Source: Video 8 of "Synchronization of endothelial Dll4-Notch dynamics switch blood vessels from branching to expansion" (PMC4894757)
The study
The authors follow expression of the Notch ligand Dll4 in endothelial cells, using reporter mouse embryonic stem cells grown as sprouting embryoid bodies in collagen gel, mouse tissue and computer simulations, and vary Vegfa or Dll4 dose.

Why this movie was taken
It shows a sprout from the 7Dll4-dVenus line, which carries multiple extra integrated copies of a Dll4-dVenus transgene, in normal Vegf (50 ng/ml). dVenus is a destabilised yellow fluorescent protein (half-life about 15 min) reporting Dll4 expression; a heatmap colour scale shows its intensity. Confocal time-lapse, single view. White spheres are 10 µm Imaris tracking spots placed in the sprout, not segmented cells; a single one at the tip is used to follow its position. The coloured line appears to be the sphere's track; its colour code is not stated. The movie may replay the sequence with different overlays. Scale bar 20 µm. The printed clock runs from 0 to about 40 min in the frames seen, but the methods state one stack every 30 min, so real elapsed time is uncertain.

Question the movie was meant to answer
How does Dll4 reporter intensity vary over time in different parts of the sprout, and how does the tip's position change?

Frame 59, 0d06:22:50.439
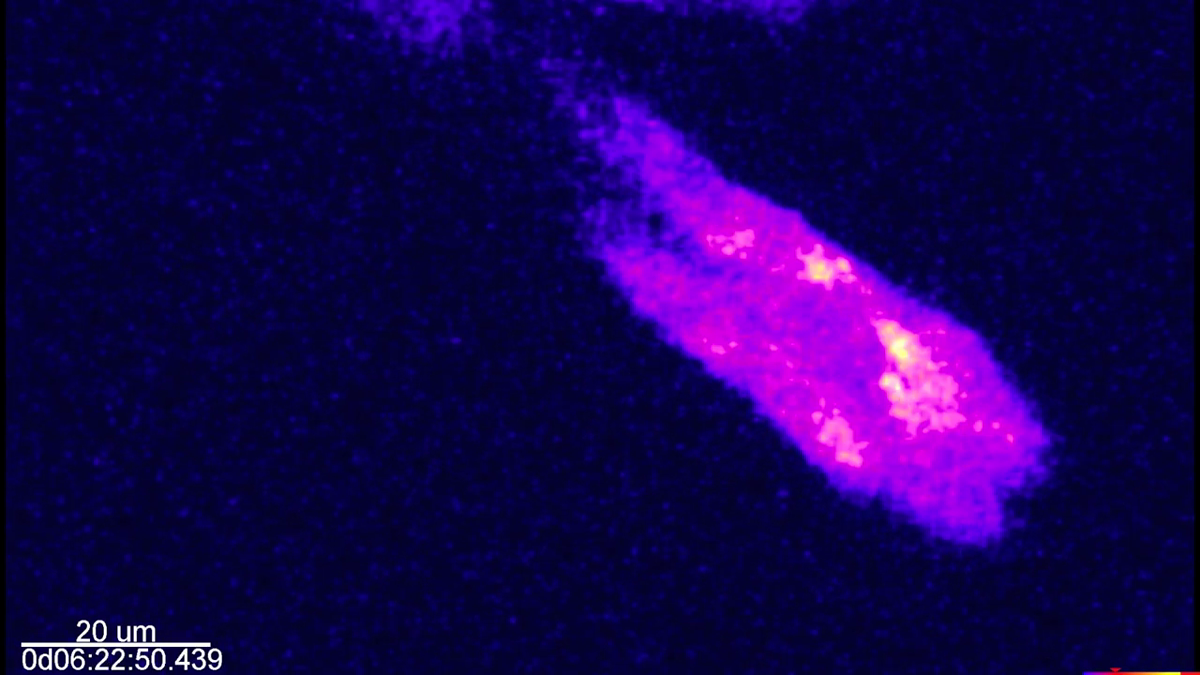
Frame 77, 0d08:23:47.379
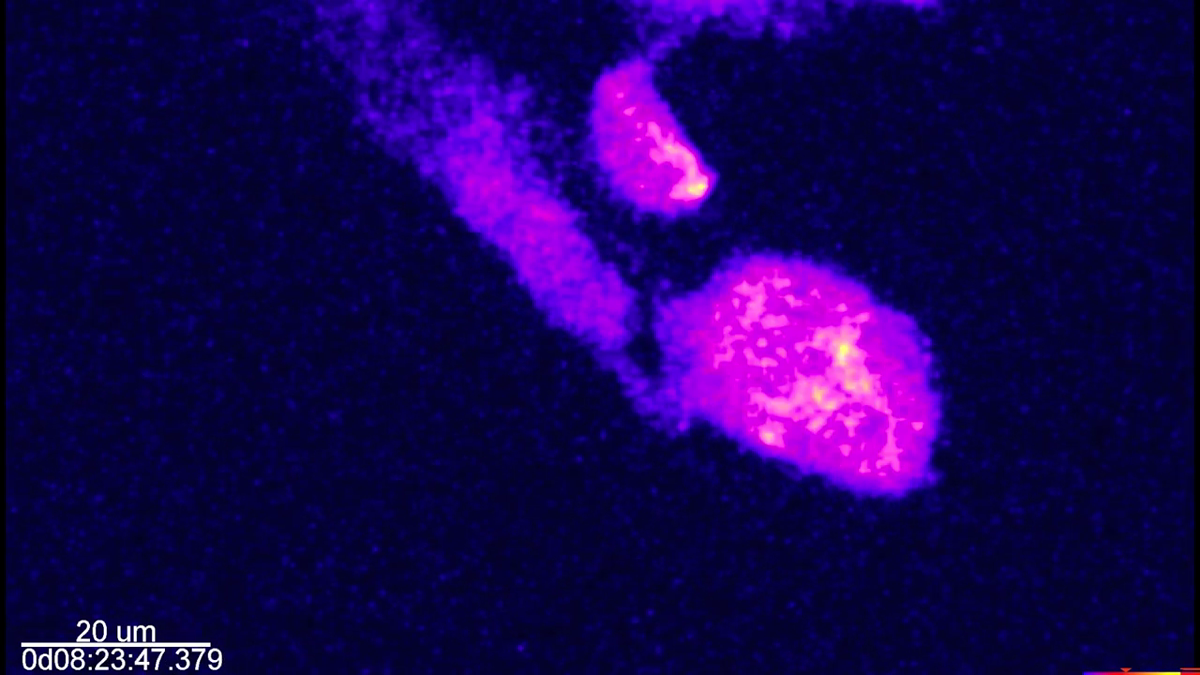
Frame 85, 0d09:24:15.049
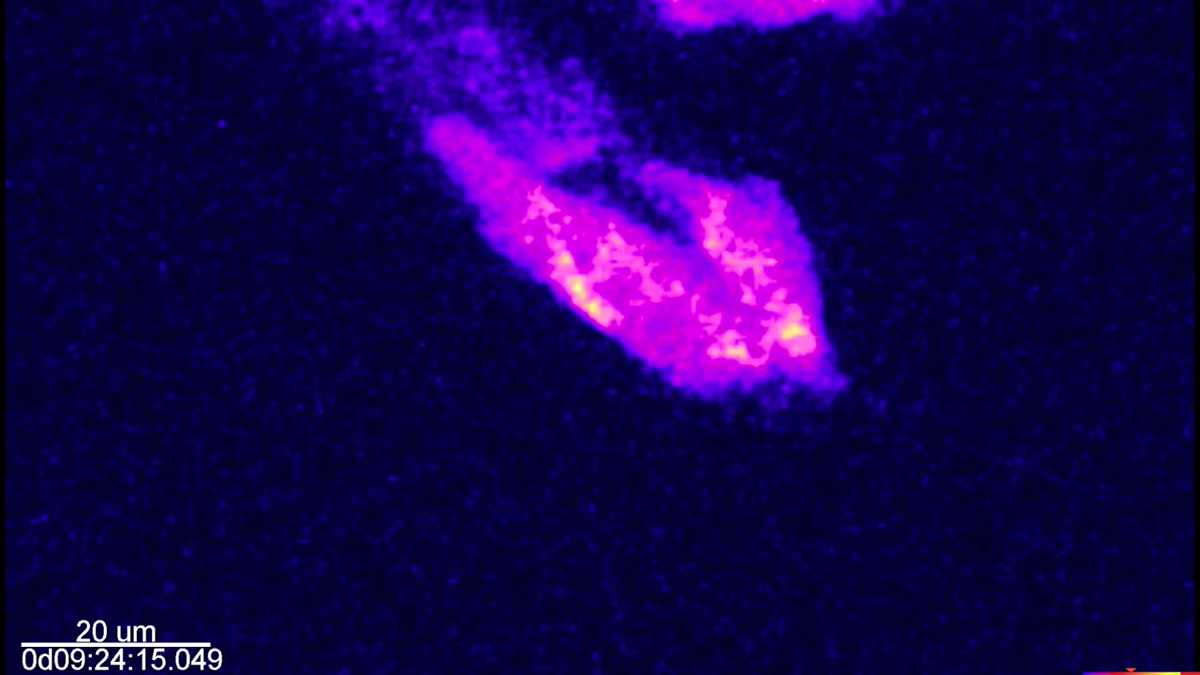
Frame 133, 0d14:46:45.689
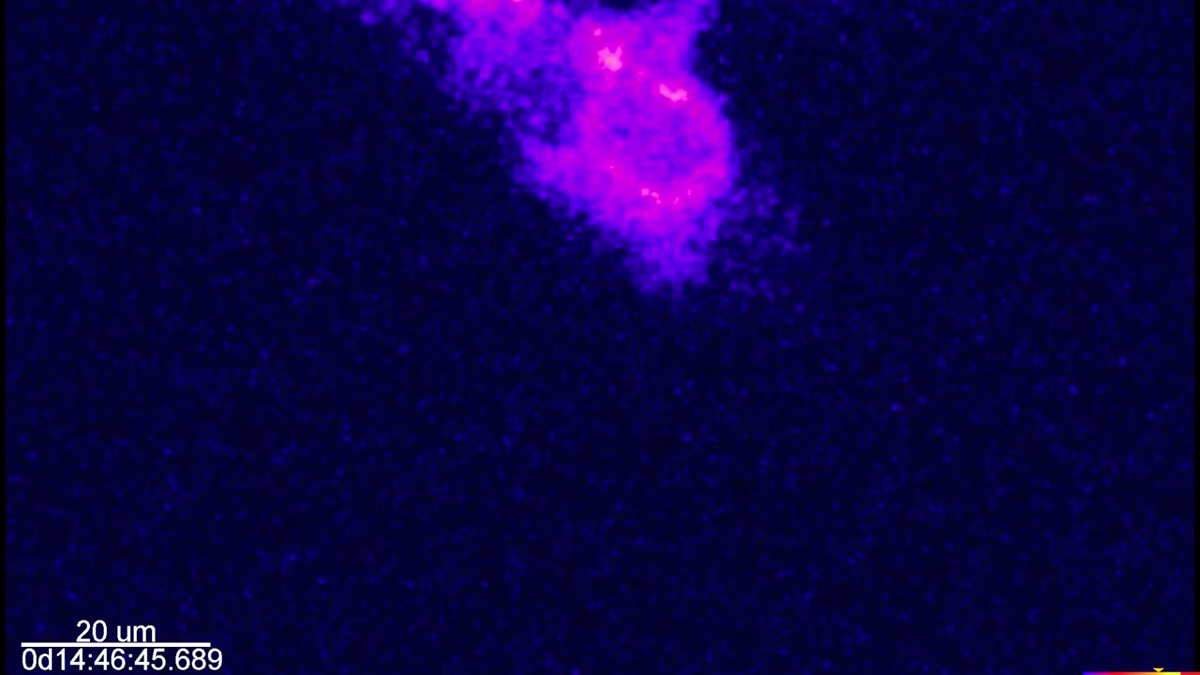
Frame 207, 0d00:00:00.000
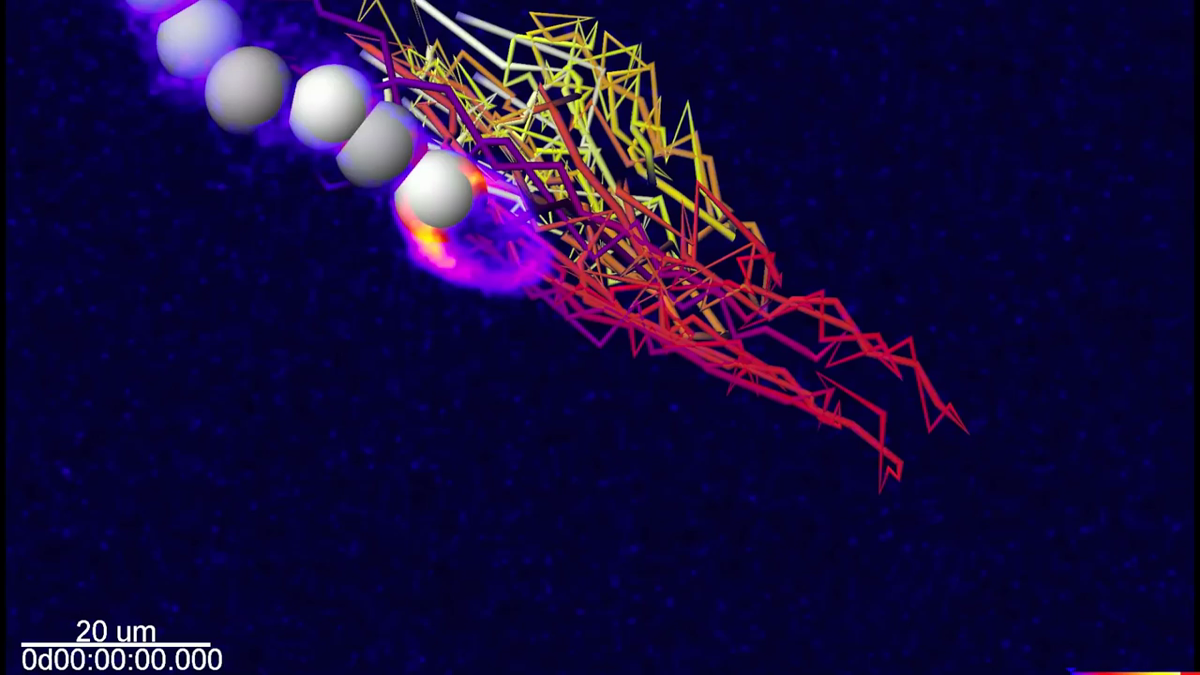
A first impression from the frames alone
A Dll4-low cell may stay ahead, so some 'retraction' and 'extension' could be the reporter turning down and up. Seen: at 14:46 the blunt body has withdrawn, but a faint haze remains ahead of it. By 15:47-16:07 a weak mass lies out in the same direction across an almost dark gap, and it brightens and dims before becoming continuous with the body. Follows from known properties: dVenus lasts about 15 minutes and is the only marker, so a cell that stops making Dll4 soon becomes invisible. Inference: a leading cell or process may have persisted at low Dll4 and then re-expressed it, rather than being regrown in an hour. This would change how tip position is read throughout the movie. Earlier folding back of the limb shows that real movement also occurs.

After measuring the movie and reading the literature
Faint material stays ahead of a withdrawing sprout
In one filmed vessel sprout, faint material stayed about 6-7 µm ahead of the bright part as it withdrew, but the withdrawal just before was too fast to be the glow fading, and the faint material ended about 12 µm short of where the new tip appeared an hour later.

What cannot be settled comes first. This sprout carries one label, a short-lived Venus reporting Dll4, shown as a projection. No second label or raw stack exists here, and no other movie gave a usable repeat (0 of 5; a check failed). The following concerns one event in one sprout.

A cell that stops making Dll4 should vanish within a few reporter half-lives, so the edge of the light need not be the edge of the vessel. The first reader suspected this at about 14-17 h.

The sighting is correct. At 14:46 and 15:07 weak signal extends 6-7 µm ahead of the bright body, well above empty regions. Dim signal also bridges the apparent gap from 16:07 to 17:28.

The stronger idea, that retraction and extension are the reporter turning down and up, is only partly supported. Between 13:46 and 14:06, 86 of 102 µm2 at the front kept under 20% of its signal, median 4%; a 15 min half-life without synthesis leaves about 40%. Something moved. About half of the 9.3 µm step is shared by the rest of the visible sprout, so tissue and stage motion are not separable. The site where the distal mass will sit is then under 5% of its later level at 4 of 4 time points, though the trace at 14:46 exceeds noise. The haze ends at 80-82 µm; the mass reaches 94 µm through intermediate positions, with one small step back, while the body does not advance.

Some measurements favour the first reader. From 14:06 to 15:27 rapid loss affects only a minority of the front at each step, so fading may contribute. Of seven backward steps of the bright edge over 5 µm in the movie, two were mostly not followed by the dim edge, at 17:28 and 19:08; the latter left dim signal 12.8 µm ahead. Bright and dim edges differ by more than 4 µm at 9 of 69 time points. The large 7-9 h retraction appears at both thresholds.

My reading: real withdrawal, persistent dim material, real re-advance of a weakly labelled mass. Whether haze and mass are one cell, and whether dim means Dll4-low, is untested.

The paper treats these changes as movement and follows one hand-placed sphere; Figure 4 and its two supplements show neither haze nor gap. Forward and backward cell movement in sprouts is already known from nuclear tracking. What is left is a modest caution about this reporter's edge.

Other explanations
(a) As first written: a leading cell stayed in place, went dark, and re-expressed Dll4 with little movement: about 0.15. For: real haze, dim bridge, 2 of 7 bright-edge withdrawals leaving a dim edge, and a projection that hides signal below the noise maximum. Against: the 13:46-14:06 loss exceeds decay; haze ends at 80-82 µm while the mass reaches 94 µm; future site nearly dark at 4 of 4 time points.
(b) Regrowth from the body into empty space, haze being out-of-focus light: about 0.1. For: nearly empty site; intermediate front positions. Against: one-sided haze, and dim bridge persisting after the bright body left.
(c) Stage, gel or focus shifts make most of it: about 0.1. For: body-only shifts correlate with tip steps (r=0.34, 68 steps, permutation p=0.003); total brightness alternates between time points (lag-one correlation -0.60). Against: r is 0.10 over the 38 later steps, and at the two advances (+8.2, +7.4 µm) the body shifted -2.1 and -0.7 µm. The shift search was limited to about 6.4 µm per axis. No fixed background pattern was found to settle drift.

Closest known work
Nearest opened besides the source: PMC6594931 (Sci Rep 2019; passages). Same: endothelial cells move forward and backward in sprouts (24 U-turn cells among 94 in five branches), often with tip overtaking; listed mean speeds about 8-21 µm/h, against about 14 µm in an hour for my front. Differs: nuclei tracked, no Dll4 reporter.
PMC4894757 (source; opened): same movie; does not separate reporter loss from movement.
Not opened, from search openings only: PMC4654812 (tip overtaking in models), PMC12702683 (zebrafish tip cells extend and retract protrusions), PMC11190438 (Her6:Venus reporter and PEST domain kinetics), PMC5898260 (Dll4 reporter allele).
Left as new: a check, in one event, of how far this reporter's edge can stand in for the sprout's edge. One search for a Dll4/Notch reporter with a constitutive label found no such test; a second was refused for lack of calls, so absence in print is weakly tested.

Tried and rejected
Automated repeat test in other movies: failed, discarded. Phase-correlation drift estimate: locked to one axis, replaced by masked matching. An early ROI on the 13:46 tip gave no null value; not used. Stage jitter as the whole explanation: rejected for the two advance steps only. Reporter switching as the whole explanation: rejected for the 13:46-14:06 step only; not excluded for later dimming, nor for the two steps at 17:28 and 19:08 where the dim edge stayed behind. No further tests were possible: calls used up.

